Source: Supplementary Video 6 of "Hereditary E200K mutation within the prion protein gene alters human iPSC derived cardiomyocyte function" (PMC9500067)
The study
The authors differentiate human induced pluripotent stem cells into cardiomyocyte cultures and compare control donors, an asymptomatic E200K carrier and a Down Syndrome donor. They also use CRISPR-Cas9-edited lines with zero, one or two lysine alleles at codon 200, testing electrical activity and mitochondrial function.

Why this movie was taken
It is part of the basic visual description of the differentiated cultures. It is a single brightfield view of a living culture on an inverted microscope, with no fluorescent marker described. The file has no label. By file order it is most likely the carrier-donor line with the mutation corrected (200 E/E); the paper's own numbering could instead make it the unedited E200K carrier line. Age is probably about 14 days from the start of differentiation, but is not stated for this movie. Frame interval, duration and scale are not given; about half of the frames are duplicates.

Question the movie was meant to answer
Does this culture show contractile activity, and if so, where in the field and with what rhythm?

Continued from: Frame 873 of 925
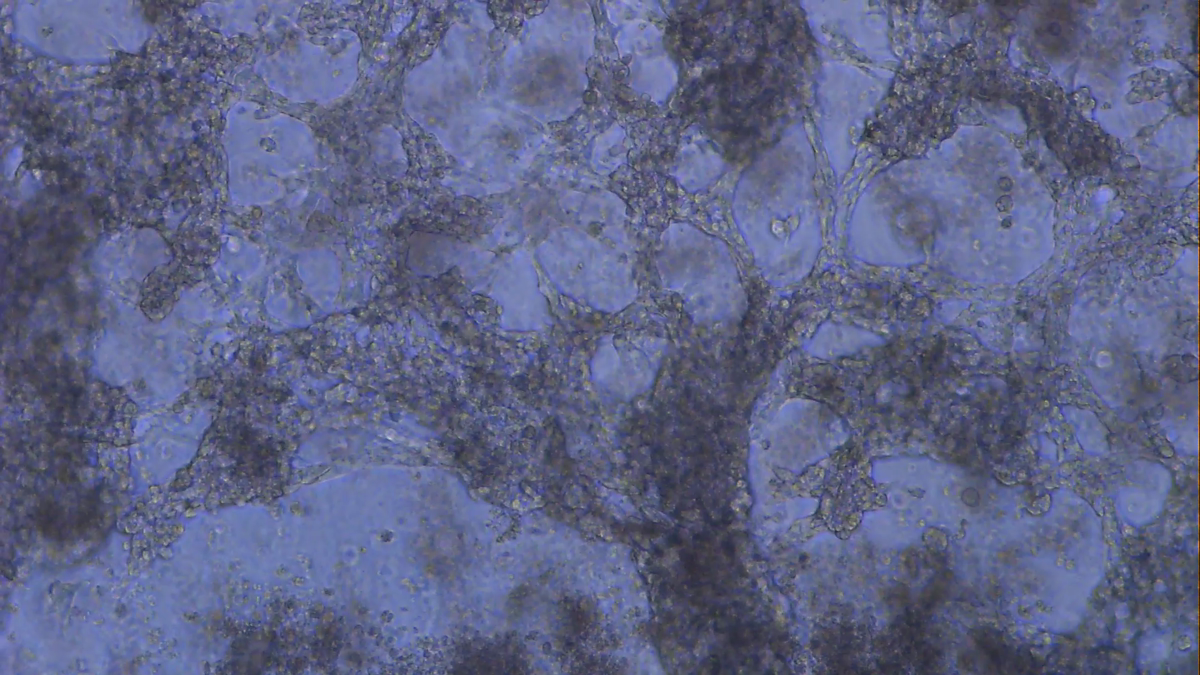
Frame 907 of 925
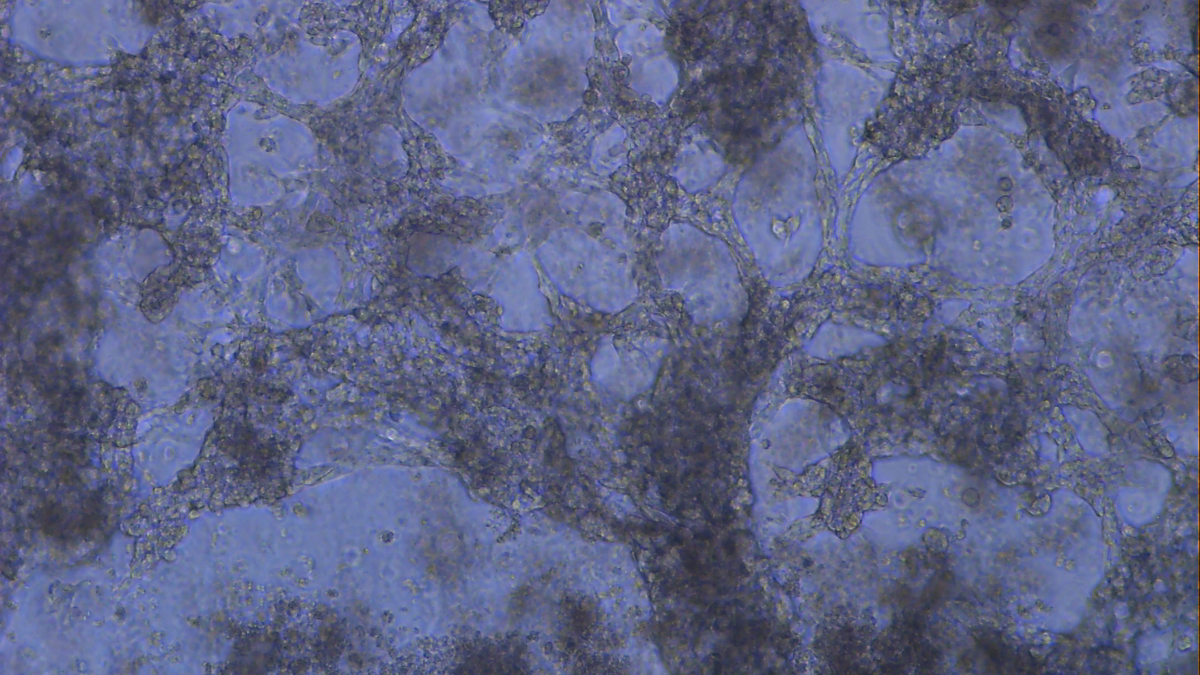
The network relaxes from its beat and then rests. The left cluster and the foot of the central ridge lose most of their displacement in the first few frames, and the remainder fades slowly. The aggregate at the right edge recovers from its own twitch by about frame 881.

About 45 frames have passed since the beat began and no second one has followed, so this again looks like an isolated discharge rather than the start of a train. Calcium has probably been cleared and cross-bridges released, since the tissue is almost back to its earlier shape.

Near frame 905 a strand beside the aggregate makes one small movement of less than a tenth of a cell width and starts back. The aggregate shifts slightly the other way from its usual twitch. That could be a weak contraction of cells just outside the field, but with one event it stays a guess.

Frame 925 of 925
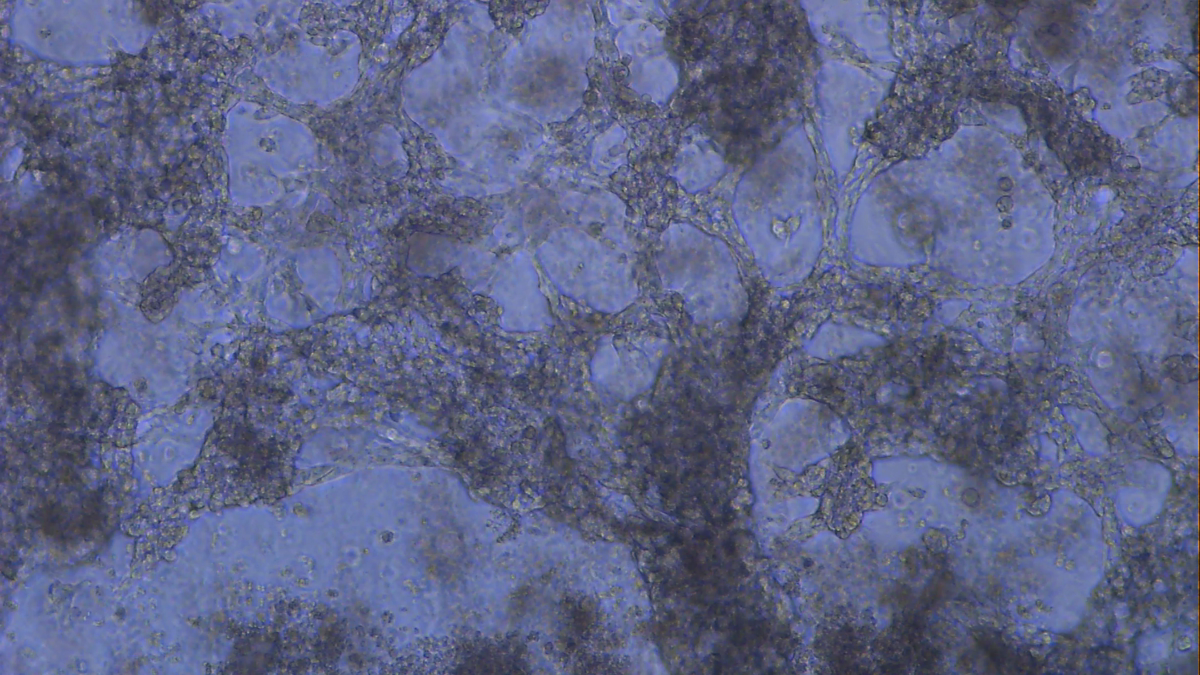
The culture ends at rest. The foot of the central ridge, the left mass and the arched strand between them hold their places, about 63 frames after the last network beat began, and the aggregate at the right edge does not twitch. Its gaps have ranged from about 74 to 114 frames, so after its twitch near frame 873 none is due before the movie ends.

The network is therefore in another silence of unknown length. Its shape is the one it held before the beat, which means that contraction is followed by full recovery and the tissue is not remodelling on this scale.

Overall the movie shows a shared contraction that starts at the lower right, recruits the left mass a few frames later and comes as single beats and one train, together with a second small site that keeps its own slower and steadier rhythm. The pacemaker, the conduction path and any effect of PRNP are not visible here.

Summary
Most of the cardiomyocyte network contracts together nine times, and a second, small site beats on its own rhythm. Each network beat starts at the foot of the central ridge and in the tissue towards the lower right, then reaches the left cell mass. That mass is first towed towards the ridge, then about four to five frames after the start reverses and pulls its cluster in. Both regions move by about one cell width; cords and gap walls elsewhere follow by a fraction of a cell. Pulls in opposite directions rule out stage movement. A slow, uniform shift of the whole field is drift, not tissue movement.

Beats rise within about four to six frames and mostly recover within about ten, leaving a small, slow tail. In cardiomyocytes generally, calcium release starts shortening, and calcium clearance, cross-bridge detachment and elastic recoil end it; this tissue is probably doing the same. It returns to its resting shape without lasting remodelling. Excitation, calcium and cell identity were not measured.

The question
Yes, the culture contracts. Network beats begin near frames 17, 243, 283, 316, 351, 387, 432, 623 and 862: one single beat, a train of six, then two single beats. Beats in the train are about 39, 34, 35, 36 and 45 frames apart, and silences of about 226, 191 and 239 frames surround it. The second site is a rounded aggregate at the far right edge, beyond the arched cord. It twitches by about a fifth of a cell width near frames 89, 171, 329, 405, 479, 577, 691, 775 and 873, and probably also near 249, where its twitch would fuse with a network beat. Counting that one, its gaps run from 74 to 114 frames, fairly regular early and longer later. Conversion to beats per minute is impossible without a frame interval, and timings are good to about two frames. Another unlabelled culture in the same series (Supplementary Video 7) beats every 32 to 40 frames throughout, so long silences are not general, but it is not a matched control. One culture cannot show a PRNP effect.

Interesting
1. The network fires in a train between long silences at nearly unchanged strength. A pacemaker near threshold that speeds up slightly, slows and fails would do this; so would an impulse that fails to leave its origin. Confidence is high for the pattern and low for the cause. Timed voltage and calcium recordings with HCN or ryanodine-receptor inhibitors would test it.

2. The lower right always leads and the left mass follows. Excitation probably crosses the cords, slowed by poor coupling; cardiac fibroblast bridges slow conduction between cardiomyocyte groups [PMC3123623]. Stretch from the first pull could instead trigger the second. Motion alone must be read with care, because passive tissue is also deformed [PMC5583397]. Confidence is high for the order and moderate for active shortening on both sides. Calcium imaging, then cutting or uncoupling the cords, would separate these.

3. The right-edge aggregate keeps its own time through the train and the silences, so it is probably not captured by the network. Confidence is high that it twitches separately and moderate that it is uncoupled, since it is cut by the field edge. Pacing the network while imaging the aggregate, followed by connexin-43 and troponin T staining, would show whether it can be captured.

